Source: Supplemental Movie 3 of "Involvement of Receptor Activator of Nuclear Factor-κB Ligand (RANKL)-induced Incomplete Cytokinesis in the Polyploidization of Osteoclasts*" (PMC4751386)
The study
The authors culture bone marrow-derived macrophages from mice and treat them with RANKL, the factor that drives them to become osteoclasts (large, multinucleated bone-resorbing cells). They ask how the cell cycle relates to the way these cells become polyploid.

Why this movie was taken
It follows individual living cells over time. The cells carry two Fucci cell cycle reporters: mKO2 (red nuclei, G0/G1 phase) and mAG (green nuclei, S/G2/M phase). Fluorescence is overlaid on grey phase contrast. Cells are in a glass-bottom dish with RANKL (150 ng/ml) and M-CSF (60 ng/ml) at 37 °C, filmed with a 20x objective, one image every 5 min. Single panel; no clock or scale bar is seen in the frames checked. Yellow arrowheads mark the cell or cells being tracked.

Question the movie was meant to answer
What happens to the marked cell over time, in its shape, its nuclei, its Fucci colour and any division or contact with other cells?

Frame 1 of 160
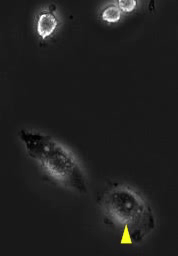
These are bone marrow-derived macrophages being pushed toward osteoclasts: M-CSF keeps the precursors alive and proliferating, while RANKL switches on the differentiation program, known from other work to run through NFATc1 and lead to cell-cell fusion. A cell can gain genomes by fusing with a neighbour, or by copying its DNA and then failing to complete mitosis or cytokinesis, and following single cells can tell these routes apart. The Fucci reporters supply the cycle state through timed protein degradation: mKO2 accumulates in G0/G1 nuclei, mAG in S/G2/M nuclei, and both are low just after division.

At the start, the marked cell is well spread and adherent, with granular cytoplasm around a darker central region that is probably its nucleus, and a thin lamella at its outer edge. Its neighbour is elongated and tapered at both ends, as in a polarised, crawling macrophage; the two lie close but show no clear joining. Three other cells are compact and strongly refractile, so they are thicker and less spread; roundness alone does not show that they are in mitosis. Neither reporter is evident in any nucleus. The marked cell could be in the early-G1 gap, or its signal may be too weak to display, so its phase and nuclear number remain open.

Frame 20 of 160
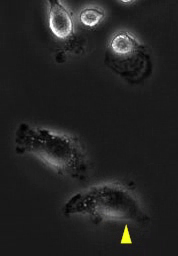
Over about 95 minutes, the marked cell changes from a spread, roughly round form to a polarised one, while remaining separate from its neighbour. Until about frame 11 it mostly ruffles around its margin. By frame 17 it has drawn out lengthwise, with a dark, active edge beneath the neighbour and a thin tail on the opposite side. This probably reflects Rac-driven actin assembly becoming concentrated at one end, which M-CSF is known to promote in macrophages. Phase-bright granules gather behind that edge; they may be macropinosomes or endosomes.

The neighbour's near tip comes close to the marked cell, perhaps touching it around frame 4, but the two outlines stay distinct. Proximity alone has therefore not led to visible fusion.

The compact cells above are motile: one extends processes by frame 4, and by frame 20 another carries a broad thin sheet beside its rounded body. That argues against mitotic rounding in these cells. Neither reporter is evident, so the marked cell's phase remains unresolved.

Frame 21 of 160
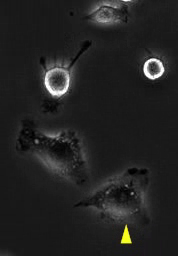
The marked cell has switched polarity without joining its neighbour. The end that carried the dark, active edge is now a thin taper, while the opposite side has widened into a fan with dark, probably ruffling corners. This suggests that actin assembly has shifted to the far side and the old front is being withdrawn, so the front described at frame 20 was temporary. The neighbour has also broadened, and the two outlines remain separate.

Both large cells change no more in this step than in several earlier ones, so the switch is ordinary remodelling for these macrophages: a whole front can be withdrawn and replaced between two images. The larger displacement is in the compact cells, which crawl into view much faster than the spread cells move.

Among these compact cells, one now lies nearer the neighbour, with a dark, irregular sheet on that side and thin straight strands behind it, probably retraction fibres left at old adhesions. Another is nearly spherical and shows no broad sheet; detachment, contraction or mitotic rounding could each explain that. Neither reporter is evident, so the marked cell's phase remains unknown.

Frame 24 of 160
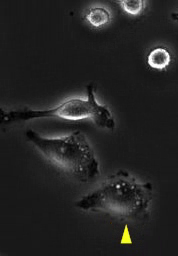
The marked cell keeps testing its surroundings without committing to a direction. The fan described at frame 21 breaks into small dark patches, probably separate ruffles, around much of the margin, while the opposite taper thickens again. The polarity switch was therefore not stable. Bright vesicles regroup around the dark centre, perhaps as macropinosomes move inward.

The neighbour narrows its far end into a tail and broadens the end facing the marked cell, yet both outlines remain distinct.

The compact cell beside the neighbour changes most: still round at frame 22, it becomes a spindle by frame 23 with a long process on one side and a ruffling sheet on the other, which has become forked by frame 24. Its rounding was thus reversible, without division. The nearly spherical cell stays round and undivided, so its state is open.

The marked cell remodels somewhat faster than it did before frame 20, while its neighbour keeps its earlier pace, which points to a change in this cell's own activity. No nuclear Fucci signal is evident.

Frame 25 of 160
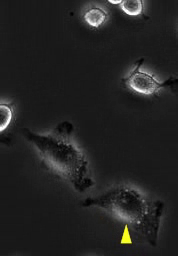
The marked cell has rebuilt a single front on the side where it formed a fan at frame 21. The scattered ruffles have given way to a broad sheet with a nearly straight, dark edge, while the opposite end narrows to a thin tail. Actin assembly has probably been concentrated at that edge again, with actomyosin contraction drawing in the rear, though one frame cannot show that this polarity will last.

The neighbour pushes a ruffling end toward that tail and raises a paddle-like lobe on its flank. The gap narrows but remains, so there is still no fusion.

The spindle-shaped cell has left its place. It most likely contracted along its long process, becoming the rounded cell now beyond the neighbour's far end. The nearly spherical cell has probably moved closer and put out several thin processes. If these identities hold, its rounding too was reversible and not mitotic, but compact cells move far between images, so a swap is possible. Neither Fucci reporter is evident in any nucleus.

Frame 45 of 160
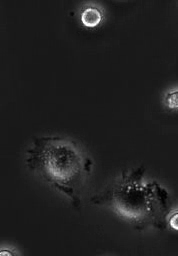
The marked cell keeps exploring without leaving its place, so the front seen at frame 25 did not last. By frame 28 it has swung a ruffling lobe to the side away from its old front. It stretches that lobe into a long arm by frame 32, then withdraws it by frame 35 and ruffles from several sites. Phase-bright vesicles repeatedly collect between the ruffles and the dark centre, including a few large ones at frames 34–35, fitting macropinosomes that form at ruffles, move inward and fuse or shrink, though no dye confirms uptake.

The neighbour alternates between tapered and multi-cornered shapes, then by frame 45 loses most of its polarity and spreads as a disc with a short tail and scattered marginal ruffles. Its ends approach the marked cell closely near frames 38–40, yet no merging follows.

Compact cells pass through quickly; one lies beside the neighbour at frame 28 and has gone by frame 32, and another presses against the marked cell at frame 43 and moves off without fusing. A third stays put and becomes a smooth sphere, from detachment, early death or mitotic rounding, without dividing so far. No Fucci signal is evident, but faint colour would be lost in this stretch, so weak mAG is not excluded.

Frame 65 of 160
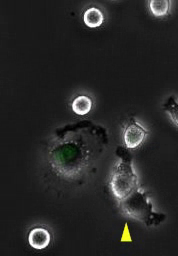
The marked cell, with faint nuclear mAG, passes from S/G2 into mitosis and furrows in two, while its neighbour advances through the cell cycle. Its mAG shows weakly from about frame 49, at roughly a quarter of the neighbour's brightness by frame 59, and is lost as the cell rounds. That fits nuclear envelope breakdown spreading a weak reporter below detection. The cell is still spread at frame 58, draws in by 59 and is a smooth sphere at 60–61, then at 62 shows two phase-bright lobes separated by a furrow, as expected when an actomyosin ring drives cytokinesis. By frame 65 the two daughters are flattening again, with ruffles at opposite ends, but still touch along a visible boundary. Abscission cannot be judged, so a later merger into one binucleate cell remains possible.

The neighbour's nucleus gains mAG from frame 47, much stronger by frames 62–65, suggesting S phase entry and continued progress as APC/C-Cdh1 stops degrading the reporter.

A spindle-shaped cell passing below at frames 53–55 carries nuclear mKO2, so G0/G1 cells are present and detectable. A compact cell comes up against the marked cell at frame 55 without visible fusion. The persistent sphere has not divided yet.

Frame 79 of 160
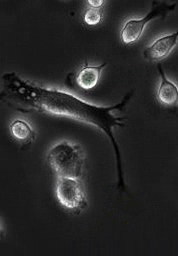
The marked cell's division reverses: the two touching lobes of frame 65 are replaced at frame 66 by one broad, continuous cell with no boundary. Either the furrow regressed before abscission or the sisters fused afterward, probably leaving a binucleate cell. No second large cell remains beside it or is seen leaving, so departure of one daughter is unlikely, although the nuclei are not resolved. No mKO2 appears to confirm G1.

The merged cell spreads a ruffling front with large phase-bright vacuoles, probably macropinosomes. By frame 77 its front lies to the opposite flank, grown from the side arm seen at frame 74, while a long tail stays anchored. A compact cell with weak mAG presses against it through frames 70–74 and later separates without fusing.

The mAG-positive neighbour rounds into a large smooth sphere by frame 71. Its bright nuclear signal drops within that one step to a faint, diffuse trace, consistent with nuclear envelope breakdown dispersing the reporter. It then cleaves by frame 76, and its daughters flatten but still touch, with a clear boundary at frame 79.

The persistent compact sphere also divides, between frames 68 and 69, into two touching smaller spheres in its place. Its long rounding therefore ended in mitosis, and it was a living cell.

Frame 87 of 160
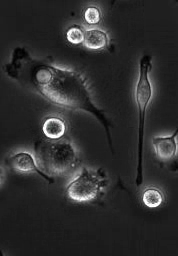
The neighbour's division now looks complete, unlike the marked cell's. Its daughters remain pressed together with a clear boundary through frame 84, then lie apart by frame 86 and stay separate at frame 87, each ruffling on its own. Abscission has therefore probably occurred, although the bridge is not resolved. No mKO2 appears to confirm G1.

The merged marked cell first stretches away from its anchored tail, then by frame 82 draws its body back while ruffling from several arms. Fine strands fan from its upper margin at frame 84, probably retraction fibres. By frame 87 it has a new front, and the tail has released, leaving a dark remnant at its old attachment. Actomyosin contraction probably tore membrane from adhesions that turned over too slowly.

A very large round vacuole appears behind the front in the same step, probably from macropinosome fusion, though an engulfed cell is possible. The compact cell that pressed against the marked cell at frame 84 appears to remain outside, and no cell visibly fuses.

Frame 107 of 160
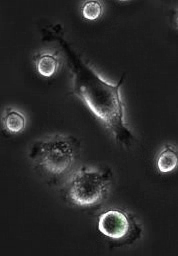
The marked cell stays one undivided cell and keeps remodelling, which fits the apparent reversal of its division but does not show how many nuclei it has. The large vacuole of frame 87 becomes oval by frame 90 and is much smaller by frame 94, while small phase-bright vesicles gather elsewhere. This suggests a macropinosome losing fluid and membrane, and makes an engulfed cell less likely. Its fronts also remain temporary: spiky and ruffling arms pull it into a star by frame 100, a vesicle-rich sheet extends toward the daughters at frame 104, and by frame 107 the cell is narrow, with thin arms at both ends.

The rounded compact cell that presses against it at frames 88–89 furrows at 90 and is two touching spheres by 91. This is the same cell that carried weak mAG earlier, so that contact was with a cell entering mitosis and ended in division, not fusion. Another presses close at frame 100 without fusing.

The neighbour's daughters stay close, sometimes touching, but keep separate outlines even as a compact cell passes between them at frame 97, supporting completed cytokinesis. Neither shows Fucci signal, though weak colour is lost through much of this stretch. A compact cell at the edge shows faint mKO2 at frames 95–97. The rounded newcomer beside the daughters carries off-centre mAG, indicating S/G2/M; its ruffling sheet suggests migration rather than mitotic rounding.

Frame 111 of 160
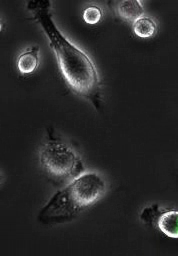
The marked cell runs a tug-of-war between two opposing fronts, and for now the one farther from the daughters wins. The arm nearer them collapses into the body by frame 108, regrows with a ruffling tip by frame 110, then shrinks to a short taper with fine retraction fibres. The opposite arm persists, widens and carries a row of phase-bright vesicles, probably macropinosomes from its ruffling end. By frame 111 the body is a teardrop drawn toward that arm, probably by traction at the front and actomyosin contraction behind.

A compact cell reaches the marked cell at frame 108, touches it with a thin process at frame 109, then withdraws and rounds up: brief contact without visible fusion.

The daughters still touch at times but keep a sharp boundary, and one spreads a broad sheet away from its sister. The mAG-positive cell, probably the same one returning, still ruffles without dividing. A newcomer beyond the marked cell shows faint nuclear mKO2, much weaker than in the spindle-shaped cell at frames 53–55 but in the same reporter, so it is probably in G0/G1. The marked cell shows neither reporter.

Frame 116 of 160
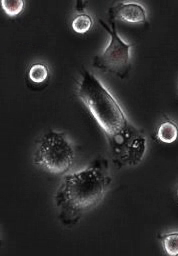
The marked cell reverses direction, so the far arm's advantage at frame 111 was temporary. A ruffling arm regrows on the side toward the daughters by frame 112. The far arm collapses to a spiky stub by frame 113, regrows at frame 114, then withdraws. A paddle-shaped side arm at frame 113 also fails. By frame 115 the surviving front fans out, and by frame 116 the body follows, leaving retraction fibres at its blunt rear. Several large vacuoles now lie behind the ruffles, consistent with renewed macropinocytosis and vesicle fusion. The front approaches one daughter without visible fusion.

The daughters separate and ruffle around much of their margins, further supporting completed cytokinesis.

A spreading newcomer keeps its nuclear mKO2, which becomes clearer by frame 116, and rounded cells also show it, so several small cells are in G0/G1. The mAG-positive cell migrates out of view undivided. The marked cell and daughters still show neither reporter. Both their lineages showed mAG before dividing, so the reporter pair is carried, and the silence more likely reflects the early-G1 gap or slow mKO2 accumulation than a missing reporter.

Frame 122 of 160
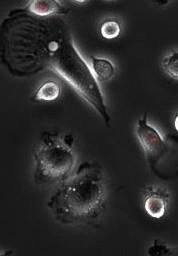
The marked cell reverses again and builds its broadest front yet, away from the daughters, so the advance at frame 116 was temporary. It first stretches between two opposing arms. By frame 119 the arm near the daughters has collapsed and the body has rounded up behind the surviving arm, probably as rear adhesions released and actomyosin contracted. That arm ruffles at frame 120, widens at 121, and by 122 is a thin fan with parallel ridges, perhaps membrane folds or actin ribs, with a tapering tail behind. Vesicles near the ruffles give way to one large vacuole, probably by macropinosome fusion.

A faint central tint at frames 119–121 is about as strong as this cell's first mAG before its earlier division, hinting at S phase re-entry, but it is not clear at 122, when the cell is stretched thin. Compact cells press against the marked cell, and the mKO2-positive cell passes close by, still apparently in G0/G1; none visibly fuses. The daughters keep ruffling as separate cells without clear Fucci signal.

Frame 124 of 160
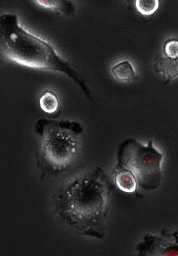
The marked cell carries the broad front it built at frame 122 beyond the field, away from the daughters. Its tail slides after it by frame 123, so the rear adhesions were releasing. By frame 124 the body is shorter and thicker, while the tail is drawn into a long thin strand, probably because actomyosin pulls the body forward faster than the last adhesions let go. Its past fronts were all temporary, so this direction need not last. Its large vacuole shrinks, consistent with a macropinosome losing fluid. The compact cell that pressed against it is left behind, so that contact ended without fusion. The hint of mAG does not return.

The daughters move farther apart, and the one nearer the marked cell gathers its scattered ruffles into a single dark band.

The mKO2-positive cell spreads broad sheets while a rounded mKO2-positive cell presses against it, but their outlines remain distinct. A ruffling newcomer has the strongest mKO2 yet, so this imaging can reveal G0/G1 nuclei. The daughters' lack of signal therefore probably reflects low expression or slow reporter accumulation.

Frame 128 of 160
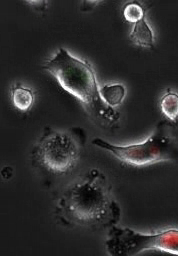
Two mKO2-positive cells may fuse, the first candidate for cell-cell fusion here. The rounded one beside its spread partner at frame 124 elongates by frame 126, and a bright, narrow waist links them at 127. At 128, one continuous spindle holds two adjacent mKO2 nuclei with no visible boundary. Both partners were apparently in G0/G1, so a fused cell would be binucleate without DNA copying. The joined outline is seen in only this frame, and tight overlap could look similar; staying joined would strengthen the case.

The marked cell reverses again. Its old tail becomes a broad ruffling front by frame 125, while the body pulls back, leaving retraction fibres at the former front. Central mAG strengthens steadily from 125 to 128, roughly fourfold in total, suggesting S phase entry and making the earlier hint more credible. At 128 the signal already forms two lobes with a dimmer gap, unlike the neighbour's single patch before its division. That suggests two nuclei, as expected if the failed division left both in one cell, and both would be replicating DNA. Compact cells touch it without visible fusion.

The upper daughter's dark band breaks into scattered ruffles; both daughters remain separate and lack Fucci signal.

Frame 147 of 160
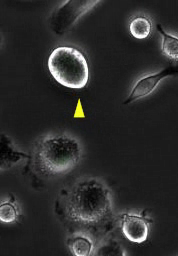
The marked cell is apparently binucleate and has now entered mitosis with both nuclei in step. Its two mAG lobes separate into distinct patches at frames 137–138 and 140, with no signal between them, and lie close together by 142–144 as both reach their brightest. Their similar intensity and joint rise fit replication in a shared cytoplasm, where common regulators are known to synchronise nuclei, and support the failed division as their origin. From frame 144 the cell withdraws its arms; at 145 both patches dim, by 146 the signal is weak and diffuse, and by 147 the cell is a smooth, refractile oval. That fits mitotic rounding and nuclear envelope breakdown releasing the reporter, as in the neighbour earlier. The arrowhead returns at 145. If both nuclei have replicated, their chromosomes probably share one or more spindles now, though none is visible.

A compact cell presses or reaches against it through frames 137–140, then separates without fusion.

A large, many-armed cell with strong mKO2 settles beside the lower daughter and by frames 143–144 reaches an arm to it, then is gone by 145: a G0/G1 cell in contact without visible fusion. The upper daughter gains faint mAG from frame 143, suggesting S phase entry; its sister shows none clearly. The candidate fused pair is almost out of view by frame 129, so fusion stays unconfirmed.

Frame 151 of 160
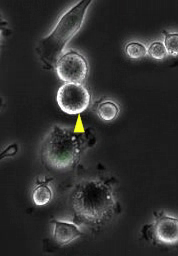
The marked cell, which appeared binucleate, completes its mitotic entry and cleaves in two. It goes from oval to nearly spherical at frame 149, still with faint diffuse mAG, then forms one waist at frame 150 and becomes two similar-sized touching spheres by 151. Its mAG fades around cleavage, as expected when APC/C degrades the reporter. A single furrow suggests that both chromosome sets were organised along one division axis, probably by a shared bipolar spindle. Each daughter could then receive one tetraploid nucleus, turning binucleation into higher ploidy per nucleus, though two nuclei per daughter remains possible. The earlier division reversed at this touching stage, so completion is not yet shown.

A much smaller rounded cell divides at frames 148–149; its daughters are far smaller than the marked cell's, consistent with the latter's greater content.

The neighbour's upper daughter strengthens its mAG, supporting S-phase progress, while its sister stays unlabelled. An elongated cell touches one new daughter at frame 151 without visible fusion.

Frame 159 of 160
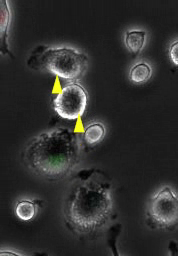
The marked cell's second division now looks complete, unlike its first. Its two daughters stay distinct while they leave mitotic rounding. They taper toward a shared contact point at frame 157, perhaps the last of a bridge, and a narrow gap opens between them by 158. The upper daughter starts first, ruffling along the side away from its sister from about frame 154; by 159 it has flattened and sent a dark front sideways. The lower one stays smooth through 156, then puts out a point toward the mAG-positive neighbour at 157–158, and is still mostly rounded at 159. Falling Cdk1 activity probably lets adhesions and Rac-driven protrusions return. Arrowheads now mark both cells, but no bridge is resolved, so abscission is inferred.

Neither daughter shows Fucci signal, fitting early G1. If one shared spindle served both nuclei, each daughter is probably mononucleate and tetraploid, but their nuclei are not resolved.

A compact cell presses against the lower daughter through frame 157, then separates by 158 without visible fusion. The upper of the neighbour's daughters keeps and strengthens its nuclear mAG, so it remains in S/G2, while its sister shows only a very faint trace at 159.

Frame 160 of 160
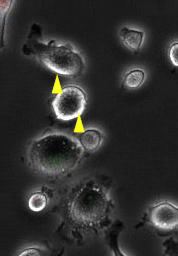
The marked cell's second division holds to the end. The upper daughter now re-polarises: its side front splits into two dark, ruffling lobes, and its body tapers toward them and moves away from its sister, widening the gap. The lower daughter stays rounded and refractile, so the sisters re-adhere at different rates. Neither shows Fucci signal, still fitting early G1. The movie therefore supports a failed cytokinesis, an apparently binucleate cycle, then division into two cells, with fusion never visible in this lineage after that first reversal. Daughter ploidy and nuclear number remain inferred.

The mAG-positive neighbour daughter loses its marginal ruffles and draws into a smooth, thicker oval while its signal falls to about half in one step. This may be early mitotic rounding with nuclear envelope breakdown, but the signal has not clearly spread, and one frame cannot exclude a focus change. A compact cell presses against it, with outlines distinct. Its sister carries very faint nuclear mAG in this frame and the one before, hinting at S phase entry.

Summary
M-CSF keeps these macrophage precursors crawling and cycling, while RANKL pushes them toward osteoclasts. Genomes can accumulate through fusion or failed division. Times are nominal at 5 min a frame; they would give only about 2 h from the neighbour's first mAG to mitosis (frames 47–71) and 7 h between the marked cell's two divisions, so real intervals are probably longer.

The marked cell ruffled and repeatedly switched polarity, probably through shifting actin assembly and rear contraction. It showed faint nuclear mAG from frames 49–59, rounded at 60–61, furrowed at 62 (about 5 h), but was one cell again at frame 66. mAG returned as a hint at 119–121, strengthened from 125 and formed two lobes by 128 and two separate nuclei by 137–140. The cell rounded from 145, cleaved at 150–151 (about 12 h), and its daughters stayed apart through frame 160 (about 13 h).

The neighbour gained mAG from frame 47, rounded at 71, cleaved by 76, and its daughters separated by 86; at least one re-entered S phase from 143. Compact cells repeatedly touched the marked cell without visible fusion, and some divided (68–69, 90–91, 148–149).

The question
The movie answers it largely. The marked cell alternates between spread and elongated shapes, shows faint mAG (S/G2), then begins a division that reverses (62–66). It is apparently binucleate, with matching mAG in two nuclei (137–144), indicating S/G2. It rounds as mAG becomes diffuse (145–149), forms one furrow (150–151) and yields two separate daughters without Fucci signal (158–160). Contacts, for example at frames 43, 88–90, 109 and 137–140, end without visible fusion.

mKO2 never appears clearly in this lineage, so G1 is inferred; weak colour is lost at frames 37–46 and through most of 88–106. The reversal takes one step: furrow regression or sister re-fusion both fit, while departure of a daughter is unlikely because no second large cell is left or seen leaving, and two nuclei appear later. Nuclear number and ploidy of the final daughters are unresolved.

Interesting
First, an apparently binucleate cell divided with one furrow (150–151). Pooling both chromosome sets on one spindle would turn two nuclei into one tetraploid nucleus per daughter, so binucleation could be a passing stage toward polyploidy. Moderately sure of the division, unsure of ploidy. In a companion movie, another binucleate cell also rounds and furrows after S/G2, then becomes a single cell again, so completion is not the only outcome. Test with live histone and tubulin labels, then DNA measurement and centrosome counts.

Second, two mKO2-positive cells may have fused (127–128), whereas mAG-positive cells contacted others without visible fusion. G0/G1 might favour fusion competence; in other work, synchronised G0–G1 arrest promoted osteoclast differentiation (PMC5000689). Low confidence: the joined outline lasts one frame before the pair leaves view, and another strongly mKO2-positive cell touched a daughter without fusing (143–144). Test by mixing cells with different cytoplasmic dyes and scoring content mixing by Fucci state, with or without cycle arrest.

Third, the large cycling cells showed no clear mKO2 after division, while other cells were bright (53–55, 124–144). Cycling cells may pass through G1 too quickly to accumulate it, with bright cells in longer G0/G1 arrest. Low confidence, since expression may differ, weak colour is partly lost, and the companion movie's cell regained faint mKO2 well after its failed division. Test with quantified reporter levels, p27 staining and EdU pulses.

